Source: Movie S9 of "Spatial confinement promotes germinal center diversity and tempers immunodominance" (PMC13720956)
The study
GCs are clusters of motile B cells in lymph node follicles. The authors use mice lacking parts of the Gα13-Arhgef1 signalling pathway, already linked to GC confinement, to ask what confinement does for the B cell response.

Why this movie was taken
It is one of the control (Arhgef1+/-) recordings, for comparison with Arhgef1-/-. An explanted popliteal lymph node from an immunized mouse was filmed by multiphoton microscopy. Tamoxifen-induced Aicda-CreERT2 switches on the Confetti reporter, labelling GC B cells at random: RFP red, YFP green, GFP cyan, CFP blue. Second harmonic signal is also blue, and macrophages autofluoresce in several channels. White dashed borders mark the initial GC regions. Gray spheres and trailing lines (about the past 350 s) mark tracked RFP+ cells outside or near GC borders; static or low-displacement cells were filtered out. Single panel, 65 µm stack every 38 s for 45 min; clock in min:sec. Scale bar 50 µm.

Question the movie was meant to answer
How do labelled cells outside or near the GC borders move over the recording, and where do they go relative to the GCs?

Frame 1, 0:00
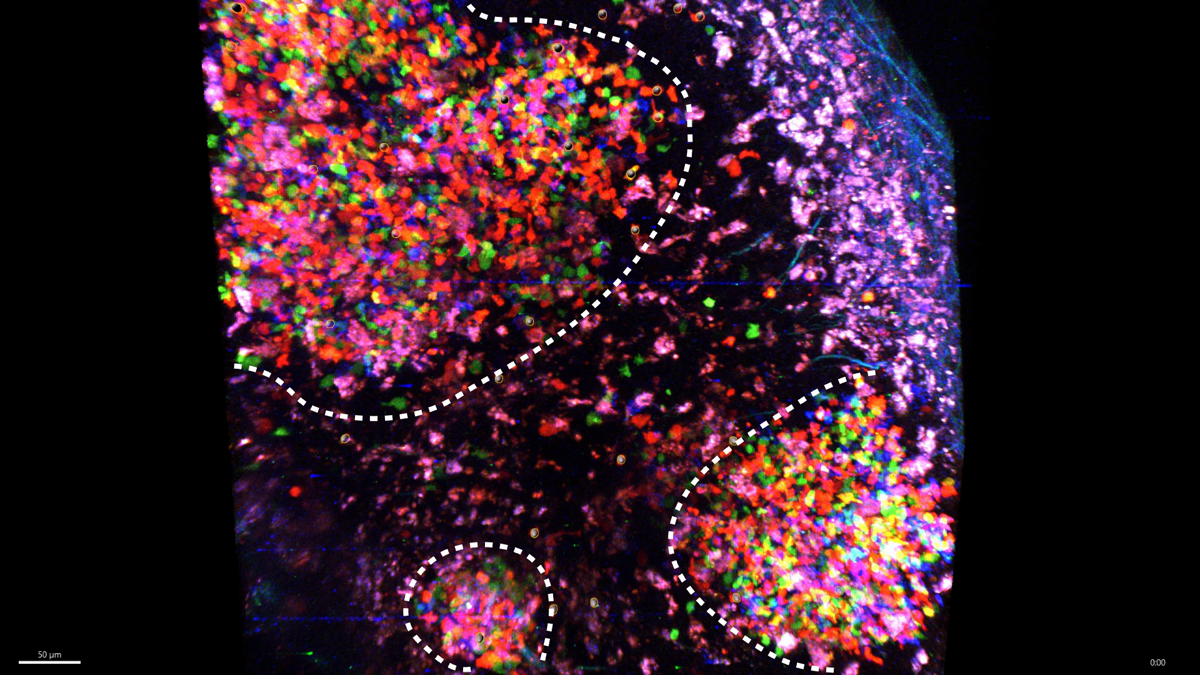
Three germinal centers (GCs) sit close together in this lymph node, each a crowd of Aicda-expressing B cells that divide, mutate their antibody genes and compete for antigen and T cell help. These cells crawl constantly, so a GC needs active guidance to stay compact. From other work, S1PR2 senses S1P, which is low in the GC and higher outside, and signals through Gα13 to Arhgef1, which acts directly downstream to restrain migration and confine GC B cells (Gα13–Arhgef1 step: PMC11362015), by activating RhoA. This control keeps one Arhgef1 allele, so confinement should be largely intact. The test is whether cells at or beyond the border turn back, wander off or reach another GC.

At the start, confinement looks strong: labelled cells are packed inside the borders and thin out steeply at or just inside them, leaving only scattered RFP+ and YFP+ cells between GCs. Those could be leavers, memory or plasma cell precursors, or activated cells that never joined; one frame cannot tell. Confetti colors are intermingled in every GC, so no single labelled clone visibly dominates. The bulky, multichannel pink bodies inside are probably tingible body macrophages that clear dying B cells; similar cells lie between GCs and densely beneath the collagen-rich capsule. The tracked cells have no trails yet, so their direction is unknown.

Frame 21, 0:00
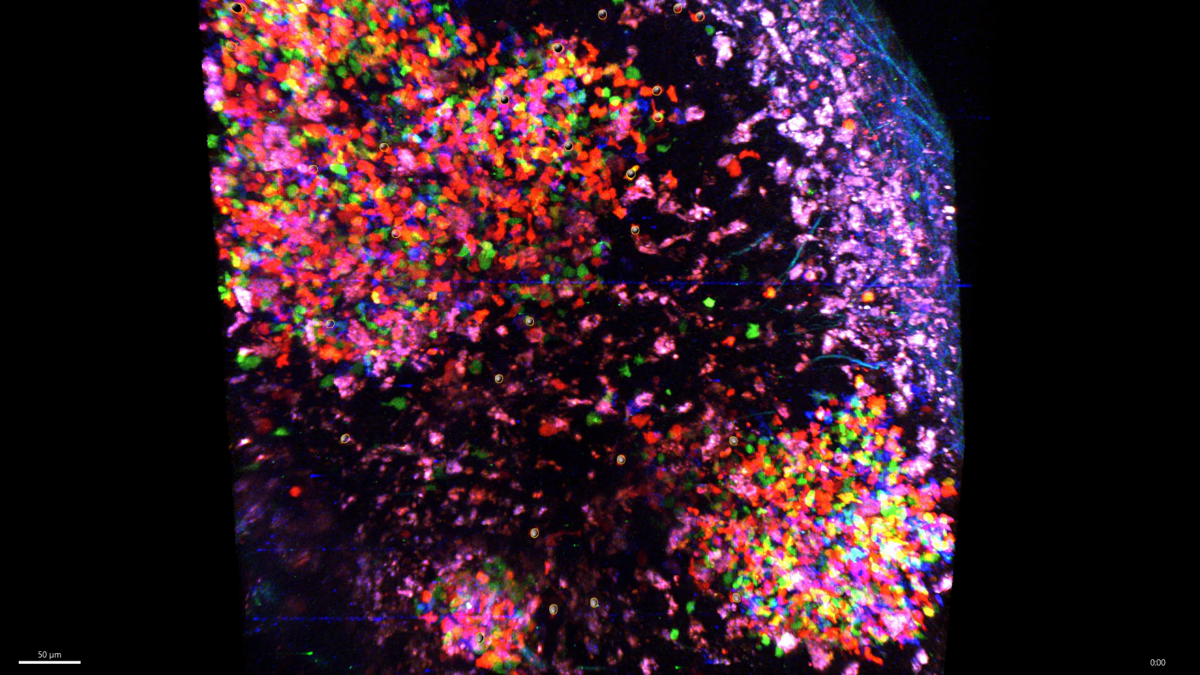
No time has passed, so the cells have not moved: the clock is still at 0:00 and only the drawn borders are gone. The three GCs remain recognisable from their own B cell crowding, which fits confinement by the cells themselves, though a single moment cannot show how it is maintained.

The drawn borders are generous. Along the large GC's flank facing the other two, the dense crowd thins out inside the line, leaving a sparse fringe of labelled B cells and probable macrophages, and its capsule-facing side is sparse near the line too. A tracked RFP+ cell there may therefore already lie outside the densest GC tissue without having crossed the border, and crossing the line is not the same as joining or leaving the crowd. Several other tracked cells appear over the large GC's interior; in a 65 µm stack they could lie above or below it, or be in it. Their direction is still unknown.

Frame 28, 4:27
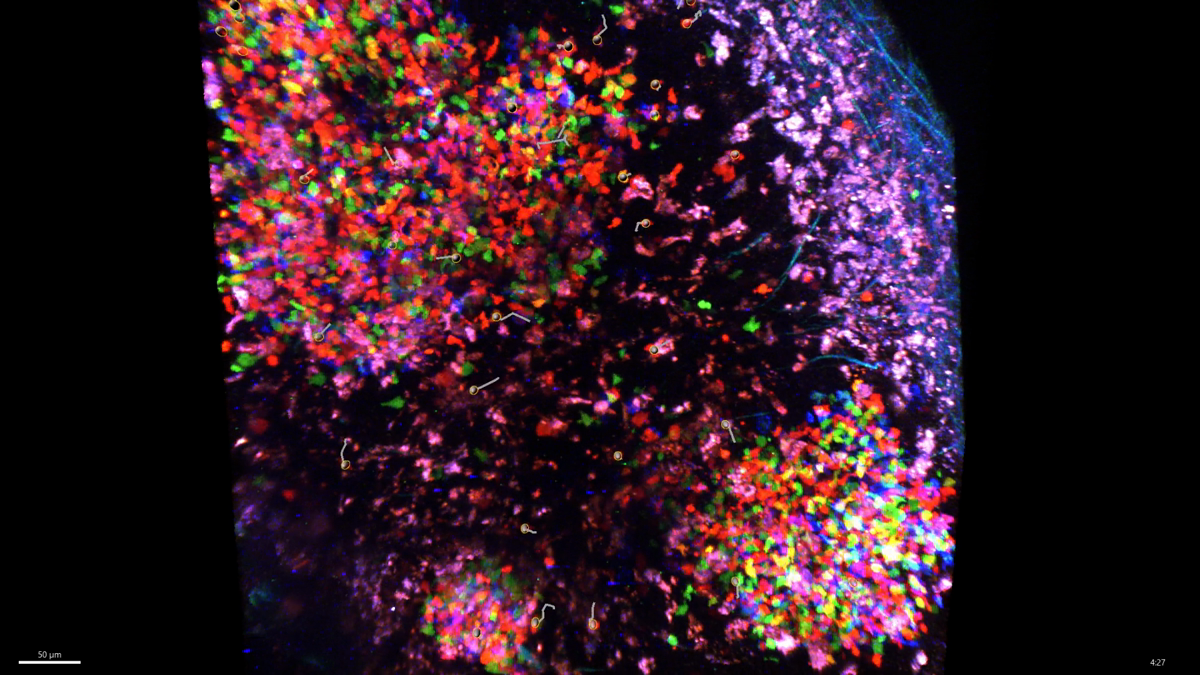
The RFP+ cells outside the dense GC tissue are actively crawling, but in no common direction. Neighbouring macrophages barely shift, so tissue drift cannot explain the trails.

One cell beside the large GC has moved about 27 µm in four and a half minutes (roughly 6 µm/min, a typical B cell speed) toward the GC's sparse fringe. Another between GCs, which began some 35 µm outside the smallest GC's border, moved mostly in one burst, then nearly stopped. A third has travelled away from the large GC, and one has stepped outward from the GC near the capsule. One that began on the smallest GC's drawn border has curved about 13 µm inside it, up against the edge of the dense crowd. Whether it joins that crowd cannot yet be told. Others have barely moved.

Such stop-and-go wandering probably combines intrinsic motility with local guidance; these short paths cannot reveal which cues dominate. All three GCs keep their outlines meanwhile, so confinement here looks dynamic: cells keep moving without the crowd visibly spreading. Depth is still unresolved for tracks over GC interiors.

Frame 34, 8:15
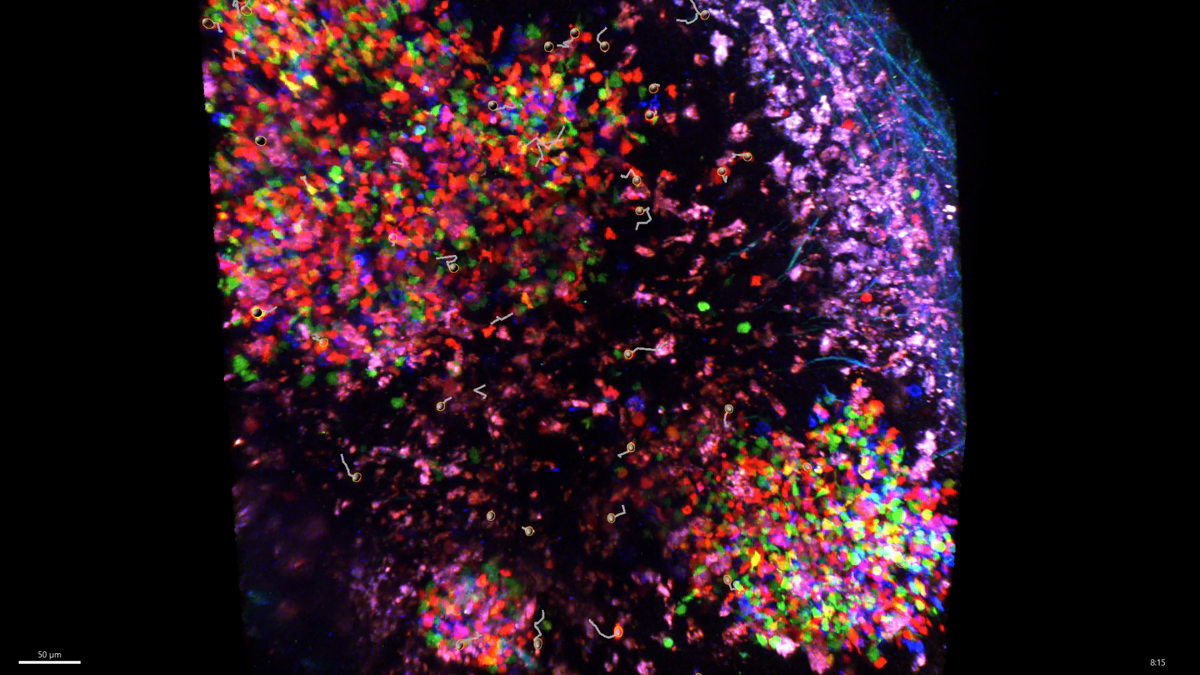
The RFP+ cells outside the dense GC tissue keep patrolling, and reaching a GC edge has not so far led clearly to entry. The cell that curved just inside the smallest GC's drawn border has moved a further 18 µm or so along the flank of the dense crowd instead of heading in, while a neighbour moved about 20 µm away from that GC. The cell outside the capsule-side GC has gone another 12 µm outward, whereas one in the gap has covered about 22 µm toward the large GC.

Beside the large GC, the earlier inbound cell slowed at the sparse fringe, and its track then ended. It may have entered denser tissue, left the imaged depth or become untrackable. Another nearby cell turned sharply and paused before its track also ended.

These reversals, and speeds of roughly 3–6 µm/min in the movers, fit exploratory crawling, probably along unlabelled follicular stroma with weak or competing guidance cues, rather than strong recall to the nearest GC. The GC outlines hold, but four minutes is too short to judge final destinations.

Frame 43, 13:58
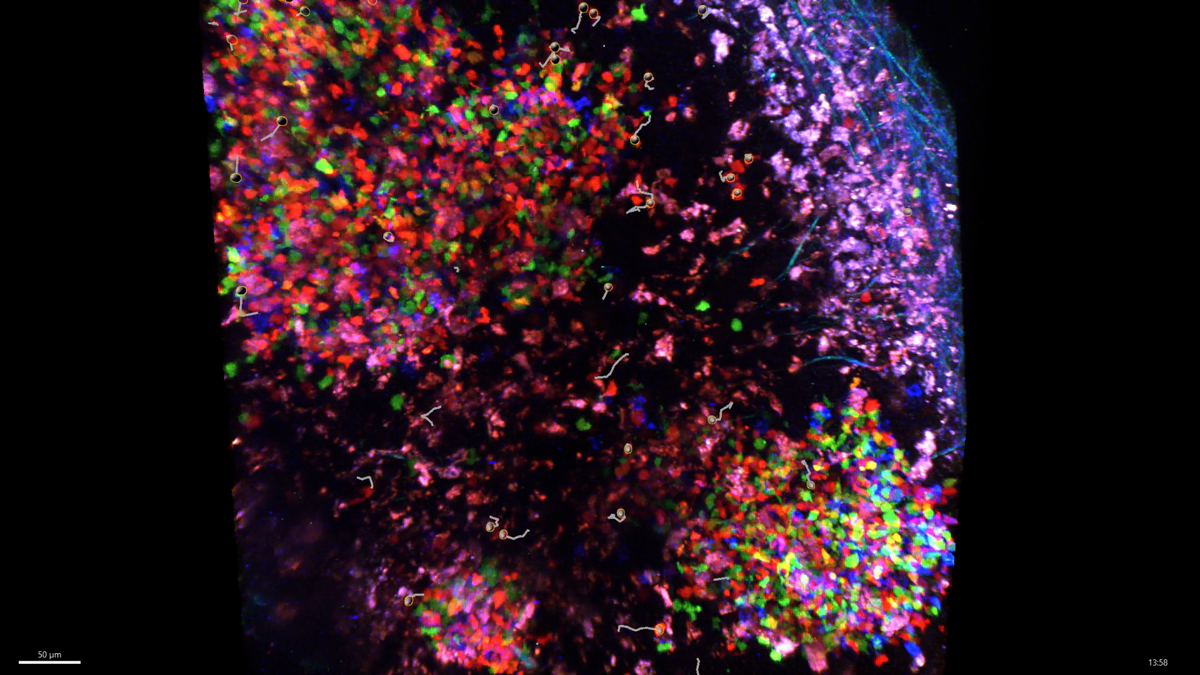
The clearest result of this interval is that a B cell outside the GCs can travel most of the way from one toward another. The RFP+ cell that had been moving away from the smallest GC has crawled about 35 µm further (about 6 µm/min) toward the capsule-side GC, and now sits beside a macrophage and a YFP+ cell still about 40 µm outside that GC's drawn border. This is not an exchange between GCs: at 0:00 the cell was already some 35 µm outside the smallest GC.

Its neighbours show this is not a general current. The gap cell that was heading for the large GC turned and travelled about 30 µm obliquely past it. Another moved about 20 µm sideways close outside the smallest GC, two more mostly paused, and one newly tracked cell edged about 10 µm outward onto the smallest GC's border. In the large GC's sparse capsule-facing rim, one cell moved about 24 µm inward to the edge of the dense crowd, while another doubled back.

The cell following the smallest GC's flank lost its track just inside the drawn line, without visibly joining the crowd. Exploratory crawling still fits best: persistent runs can carry a cell across the tissue between GCs, while none of the crowds visibly spreads.

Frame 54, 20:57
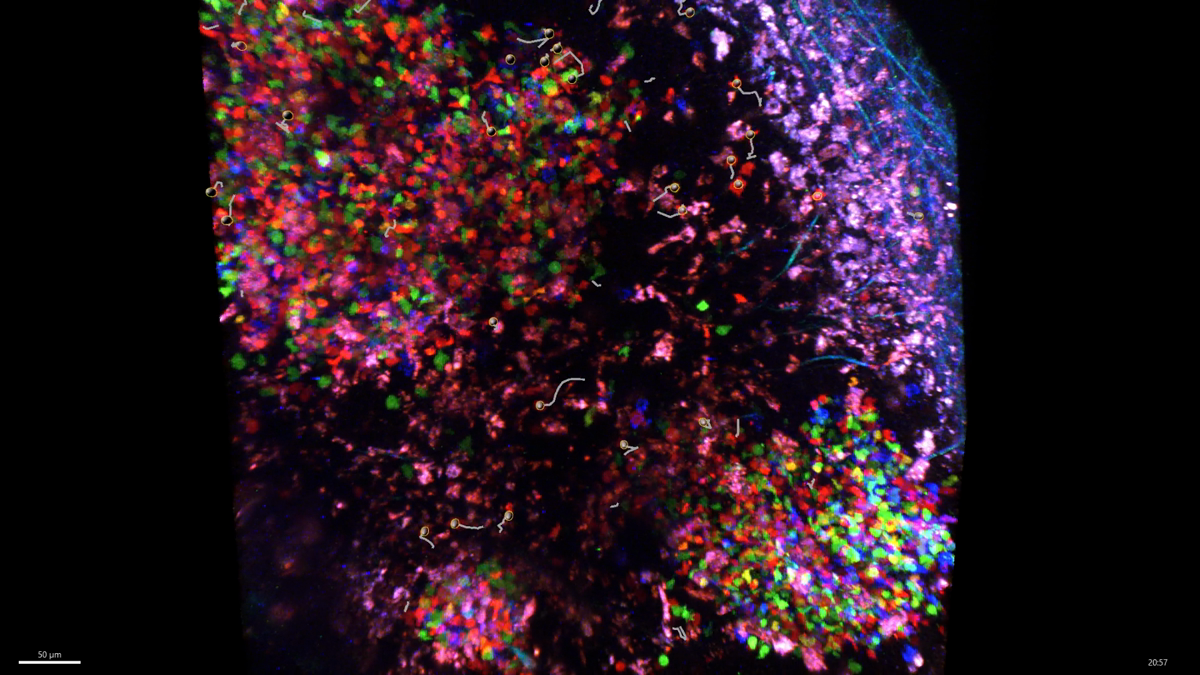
The RFP+ cells outside the GCs keep crawling, still without clear recall into one. The fastest, the gap cell that had turned past the large GC, covers about 50 µm in seven minutes, running beside that GC's flank toward the zone facing the smallest GC, but does not turn in.

At the large GC's capsule-facing edge, two cells that were in the sparse rim move outward by some 20–25 µm: one crosses the drawn border to lie about 10 µm beyond it, the other stops just inside. In projection this is the clearest outward crossing so far, although neither came from the dense crowd. Another near the capsule travels similarly far back from the macrophage-rich layer, and one slides about 30 µm past the smallest GC. Two others near the capsule-side GC barely shift. The cell that had travelled toward the capsule-side GC came no closer than about 30 µm to its border before its track was lost.

Proximity to a GC alone evidently does not draw these cells in. They may respond weakly to GC-retaining cues, or be memory or plasma cell precursors, but RFP cannot distinguish these. None of the dense crowds spreads outward; instead the large GC's capsule-facing rim has grown sparser, in RFP and YFP alike, with no matching rise beyond the line.

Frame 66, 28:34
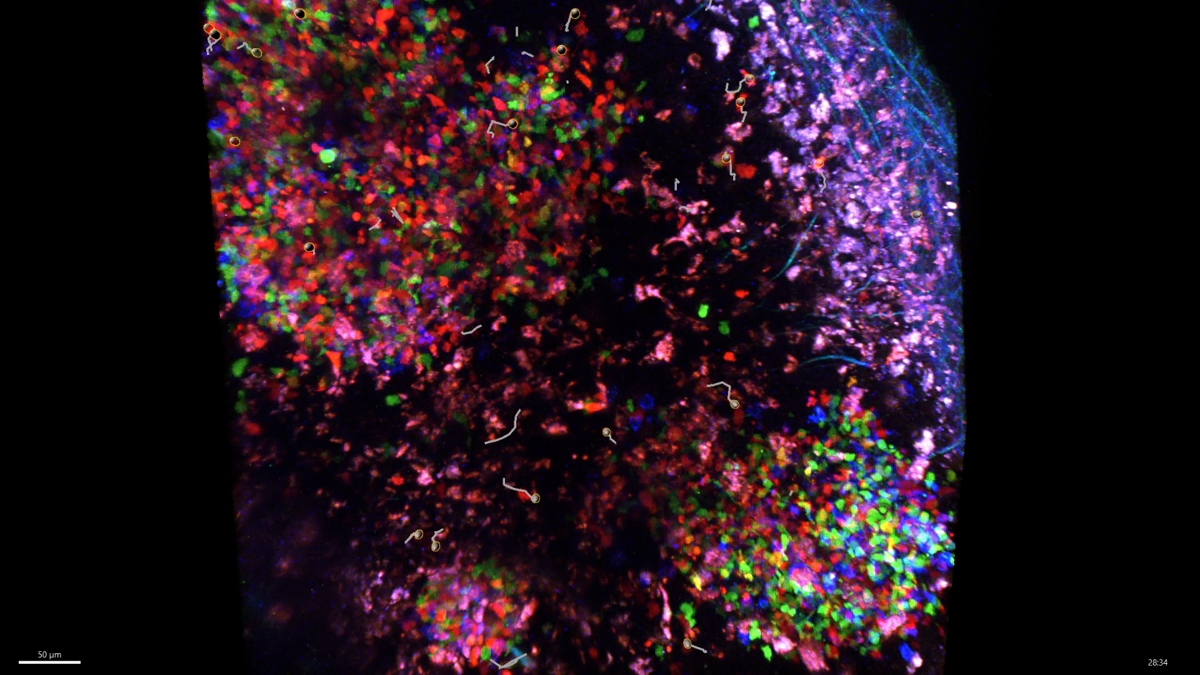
The RFP+ cells show different outcomes side by side: two close on dense GC tissue while others pass by, and no entry is proven. In the large GC's sparse fringe facing the smallest GC, already inside the drawn border, one cell crawls about 27 µm along the rim and up against the dense B cells before its track ends. It may have joined the crowd, changed depth or become untrackable. The cell that had slid past the smallest GC has curved back around it and now lies only about 8 µm outside its border.

The fast flank runner covers a further 50 µm or so (roughly 8 µm/min), leaving the large GC's side toward the smallest GC, but its track ends some 80 µm short of it. Another cell in that gap runs about 30 µm obliquely toward the capsule-side GC. One cell outside the capsule-side GC bends toward its loose margin, while another drifts some 18 µm away. Cells near the capsule make only short, turning moves.

An isolated YFP+ cell in the gap stays nearly still, so not every labelled cell outside is roaming. None of the three crowds spreads outward, consistent with exploratory motility around confined crowds.

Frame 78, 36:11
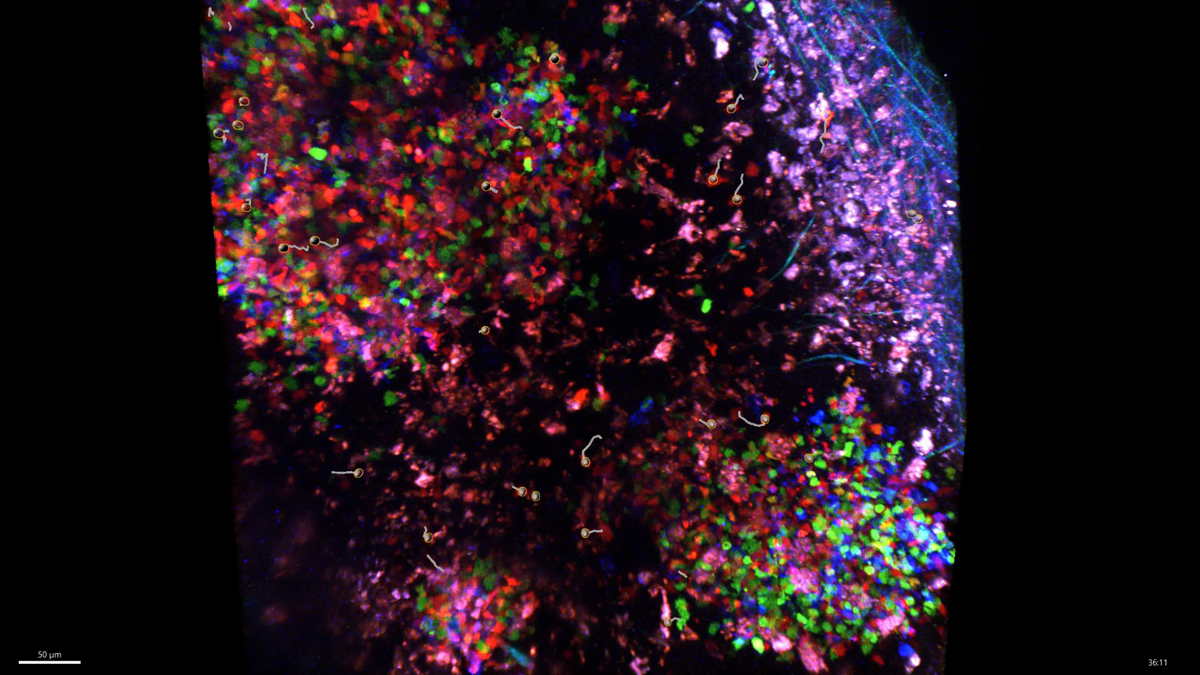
The clearest event of this interval is an RFP+ cell crossing into a GC's drawn border from outside. The cell that had skirted the smallest GC turned in, crossed the line and reached about 11 µm inside, in the macrophage-rich margin of the dense crowd, before its track ended. It came from tissue outside, after several minutes of movement around the GC rather than a straight approach. Whether it joined the crowd or passed above or below it remains unproven.

Other cells slow, turn or skirt a GC rather than converging on one. The cell that bent toward the capsule-side GC follows its outer margin for about 27 µm, close to the line, without visibly entering. The one drifting between GCs turns and runs about 28 µm away from the large GC, while the cell that had run obliquely toward the capsule-side GC appears to stall. Two cells between the large GC and the capsule move roughly in parallel, perhaps along shared stroma.

Two tracked cells over the large GC's interior travel about 20 µm the same way, while one nearer its edge reverses. If these lie within the GC, they are circulating inside it, but depth remains unresolved.

Such mixed movement still fits intrinsic motility with weak guidance, and it allows occasional return. No crowd spreads outward, so confinement persists despite continued traffic.

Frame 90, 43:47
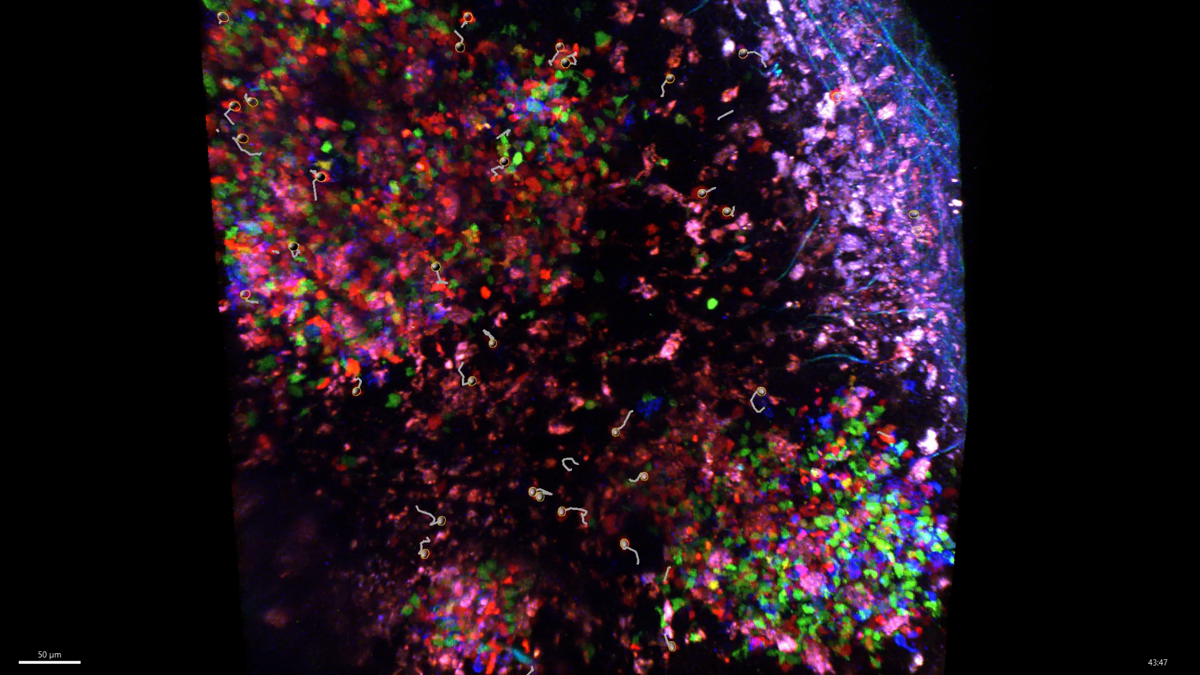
The RFP+ cells outside the GCs end the recording as they began, exploring with frequent turns and no shared destination. The cell skirting the capsule-side GC loops back and moves about 20 µm outward, so contact with the loose margin did not commit it to enter. Another retreats some 25 µm from that GC's facing edge, while a neighbour edges inward. One cell creeps about 13 µm to the rim of the smallest GC. In the large GC's sparse fringe facing the smallest GC, one moves outward about 20 µm, then stalls near the line; on its capsule-facing side another moves about 20 µm outward to the drawn border. The pair over its interior stops travelling together: one track ends and the other reverses.

Across nearly 44 minutes, cells approach, skirt and leave GC margins. A few cross a drawn border in either direction, but none is proven to join or leave a dense crowd, and filtering out slow cells exaggerates this mobility. None of the crowds spreads outward, although the large GC's capsule-facing rim is now sparse, as expected if S1PR2–Gα13–Arhgef1 signalling restrains most GC B cells. The roamers probably respond less to that cue, but only comparison with Arhgef1-/- nodes can test the pathway's role.

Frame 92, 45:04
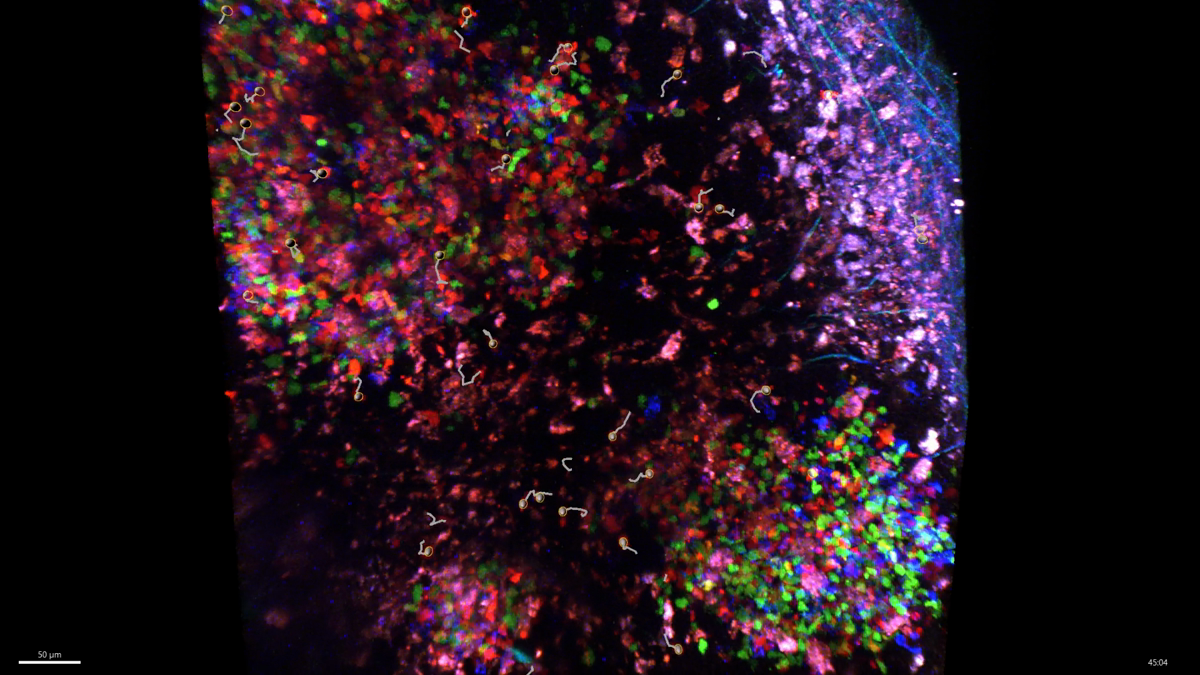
The RFP+ cells outside the GCs keep up the same stop-and-go crawling to the end. In only 77 seconds most paused or shifted a few micrometres, while a few took short steps. Of two cells lying side by side between the GCs, one moved about 13 µm obliquely toward the smallest GC while its companion stayed put, so even close neighbours are not in step, which fits intermittent intrinsic motility better than a shared strong cue. A cell between the large GC and the capsule turned and moved a similar distance.

The cell at the rim of the smallest GC has stalled there without visibly entering, and the one at the capsule-side GC's facing edge advanced only about 4 µm. Three more tracks ended outside the dense crowds, leaving those fates unknown. The crowds do not change visibly over this step, so confinement persists at 45 minutes, but whether roamers usually rejoin a GC remains open.

